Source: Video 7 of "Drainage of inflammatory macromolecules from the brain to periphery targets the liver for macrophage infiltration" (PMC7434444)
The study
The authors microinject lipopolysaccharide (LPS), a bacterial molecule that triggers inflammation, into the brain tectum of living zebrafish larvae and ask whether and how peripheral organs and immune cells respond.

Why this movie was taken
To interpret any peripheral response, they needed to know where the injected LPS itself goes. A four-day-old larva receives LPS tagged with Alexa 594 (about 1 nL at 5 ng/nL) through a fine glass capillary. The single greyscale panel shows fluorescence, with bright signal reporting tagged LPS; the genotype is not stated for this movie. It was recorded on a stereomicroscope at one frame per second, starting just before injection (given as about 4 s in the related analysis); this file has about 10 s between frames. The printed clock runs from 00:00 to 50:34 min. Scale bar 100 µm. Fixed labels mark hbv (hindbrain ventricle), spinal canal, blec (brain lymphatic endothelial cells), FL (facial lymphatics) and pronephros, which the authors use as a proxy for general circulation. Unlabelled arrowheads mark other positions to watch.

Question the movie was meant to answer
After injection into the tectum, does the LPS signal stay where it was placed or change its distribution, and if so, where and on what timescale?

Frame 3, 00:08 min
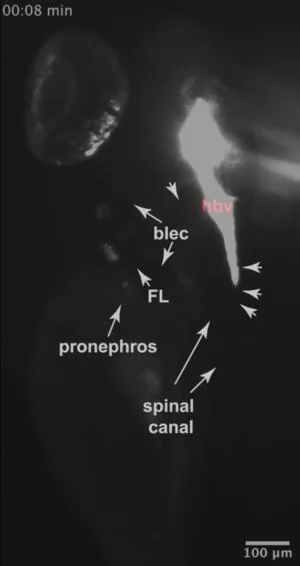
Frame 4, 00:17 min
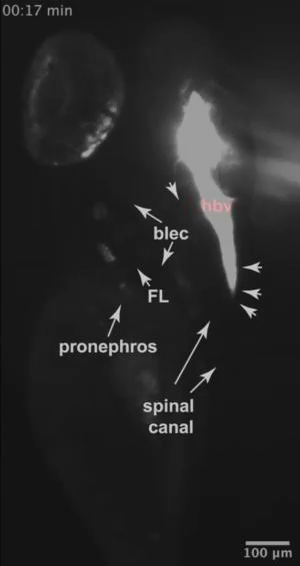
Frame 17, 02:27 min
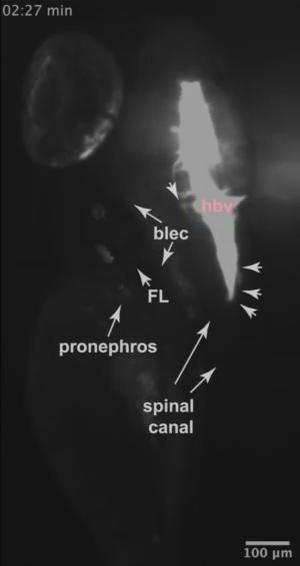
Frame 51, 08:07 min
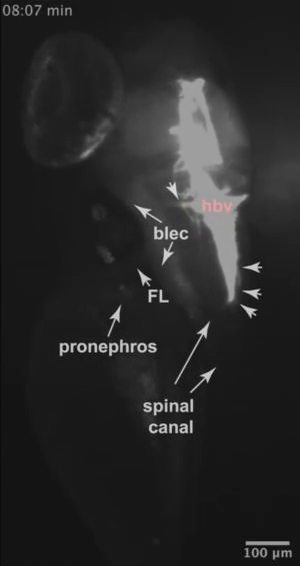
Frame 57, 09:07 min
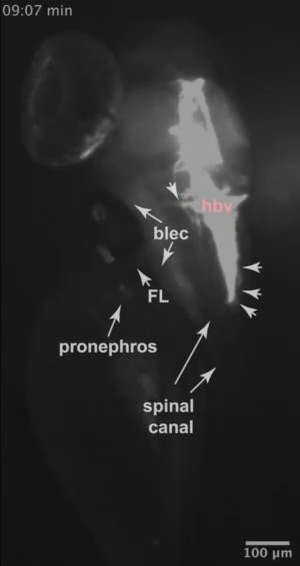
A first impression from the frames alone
The spinal canal stays shut to a pulse that fills the brain ventricles in seconds, and opens only after many minutes by a separate ventral path. Seen: injection fills the midbrain and hindbrain lumens about 300 µm caudally by 00:08. The taper then stops, while a thin ventral strand starts to lengthen only from about 13-15 min and passes the first canal position at about 25-31 min. Inference: with an open, wide junction, the pressure pulse should have pushed tracer into the canal. The junction may be collapsed, valve-like, very resistive, or LPS-adsorbing, so that it protects the canal from pressure transients in the brain. Dilute early LPS below detection is the main alternative. The sharp contrast between pressure-driven filling and the delayed canal is not explained by the background.

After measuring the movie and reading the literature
Brain tracer enters spinal canal fast or slowly
In one fish, labelled LPS filled the brain cavities within seconds but crept down the spinal canal over about 40 minutes, whereas three other fish from the same paper show tracer in the canal (in one of them, in a line I take to be the canal) within a fraction of a second to 20 minutes, so the canal is not generally shut to an injection pulse.

The cause of the delay is untested, and the reading that the canal is shut to pressure came out against the evidence: it holds in at most 1 of 4 fish seen.

The observation is real in the Video 7 fish. Labelled LPS fills the midbrain and hindbrain cavities by 8 s, and the dorsal taper is fixed by about 5 min. A separate ventral strand then appears, and its front travels down the trunk from about 13 to 50 min at about 0.2 um/s. During the first minutes canal contrast is within half a grey level of zero where it later reaches 33-58. Drift does not explain this.

Other fish differ. In Video 6, 10 kDa dextran runs into a similar ventral strand within 0.1-0.3 s of injection, so a pulse can enter. In a second LPS fish, shown as stills, the canal is plain well down the trunk by 5:00. In a third (Video 5), LPS and co-injected dextran both mark a straight line in the far trunk in the first frame, 10-20 min after injection. I infer from its position above the notochord that this is the canal; it is unlabelled. Of three LPS fish, one is slow. This also speaks against LPS itself being the main cause, although Video 5 starts too late to exclude a short lag.

The separate ventral path is known anatomy: the canal branches from the ventral diencephalic ventricle, through a duct about 7 um wide in embryos. The paper's own sections show the canal deeper than the hindbrain ventricle.

My favoured explanation, about even odds, is that this bolus poorly reached the ventral duct and slow spread followed. One measurement cuts against it: the top of the strand brightened by 5 min, yet signal 27 pixels further down was only half-risen near 13 min. That fits slow movement along a narrowed or poorly flowing duct, unless the early brightness is halo from the saturated ventricle. Model fits cannot separate spread from slow drift, and front shape depends on threshold: straight at low threshold, accelerating at half-maximum.

Transport on the Reissner fibre is unlikely: spots on the strand stay put, and the same test finds synthetic moving spots.

The paper labels the canal in stills but does not plot its timing. Nearest is Thouvenin 2020, with slow, size-dependent spread along the same route. What is new is one slow fish among faster ones. 'Within seconds' does not describe canal entry in Video 7.

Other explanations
(1) Junction generally closed, valve-like or pressure-protecting: about 3%. Against: 1 of 1 dextran pulse enters at once, and 2 of 2 other LPS fish have early canal signal (the second by inferred identity). (2) Duct narrowed, collapsed or poorly ciliated in this one fish: about 25%. For: slow movement even where the strand's top is already bright. No direct test exists here. (3) LPS-specific retardation by aggregate size or wall adsorption: about 8%. Against: the second LPS fish is much faster, and in Video 5 LPS lies in the same far-trunk line as co-injected dextran in frame 1 (red contrast 23-35, blue 46-50 grey at x=760-910). For: dextran in Video 6 is fastest; in embryos larger particles have slower fronts. Video 5 starts too late to exclude a lag of minutes. (4) Early dilute LPS below detection: about 8%. (5) Display, drift or focus artefact: about 2%; no drift, but small frame jumps at 74 and 278. The remaining few percent includes the Reissner-fibre case.

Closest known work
Nearest: PMC6989091 (Thouvenin 2020, passages read). Same: at 30 hpf a narrow ventral duct feeds the canal, dextran fills it quickly, and 20 nm beads take about 2 h for about 2 mm, slower in paralysed embryos and barely entering in cilia mutants. Differs: younger, beads and dextran; fronts follow the square root of time. Left as new: only that LPS in one 4-day fish took tens of minutes while other fish did not. PMC4915066 (Fame 2016, passages read): canal branches from the ventral diencephalic ventricle. PMC12344991 (passages read): modelled slow-diffusing particles fail to reach the posterior ventricle. PMC10617989 (passages read) and PMC8261243 (passages read): Reissner fibre moves slowly caudally and is proposed to carry CSF substances. PMC6351570 (passages read): LPS-core aggregates of tens of nm in vitro. PMC7891109: tried, not openly available.

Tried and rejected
Fibre-borne moving spots: not seen, with a working positive control. Unconfined square-root front from the injection time: worse than a line for the 6- and 10-grey fronts, yet diffusion with the measured late source fits acceptably, so mechanism is not settled. Drift: rejected. First kymograph contaminated by printed arrows, redone with one flank. Bolus-depth comparison: edges measured, but Video 6 has no scale bar and text labels contaminate some Video 7 rows, so it stays qualitative. Missing and not runnable here: entry time of co-injected dextran and LPS in one fish from second zero (Video 5 starts too late), unsaturated exposure, measured pressure or volume, cilia or scospondin mutants.

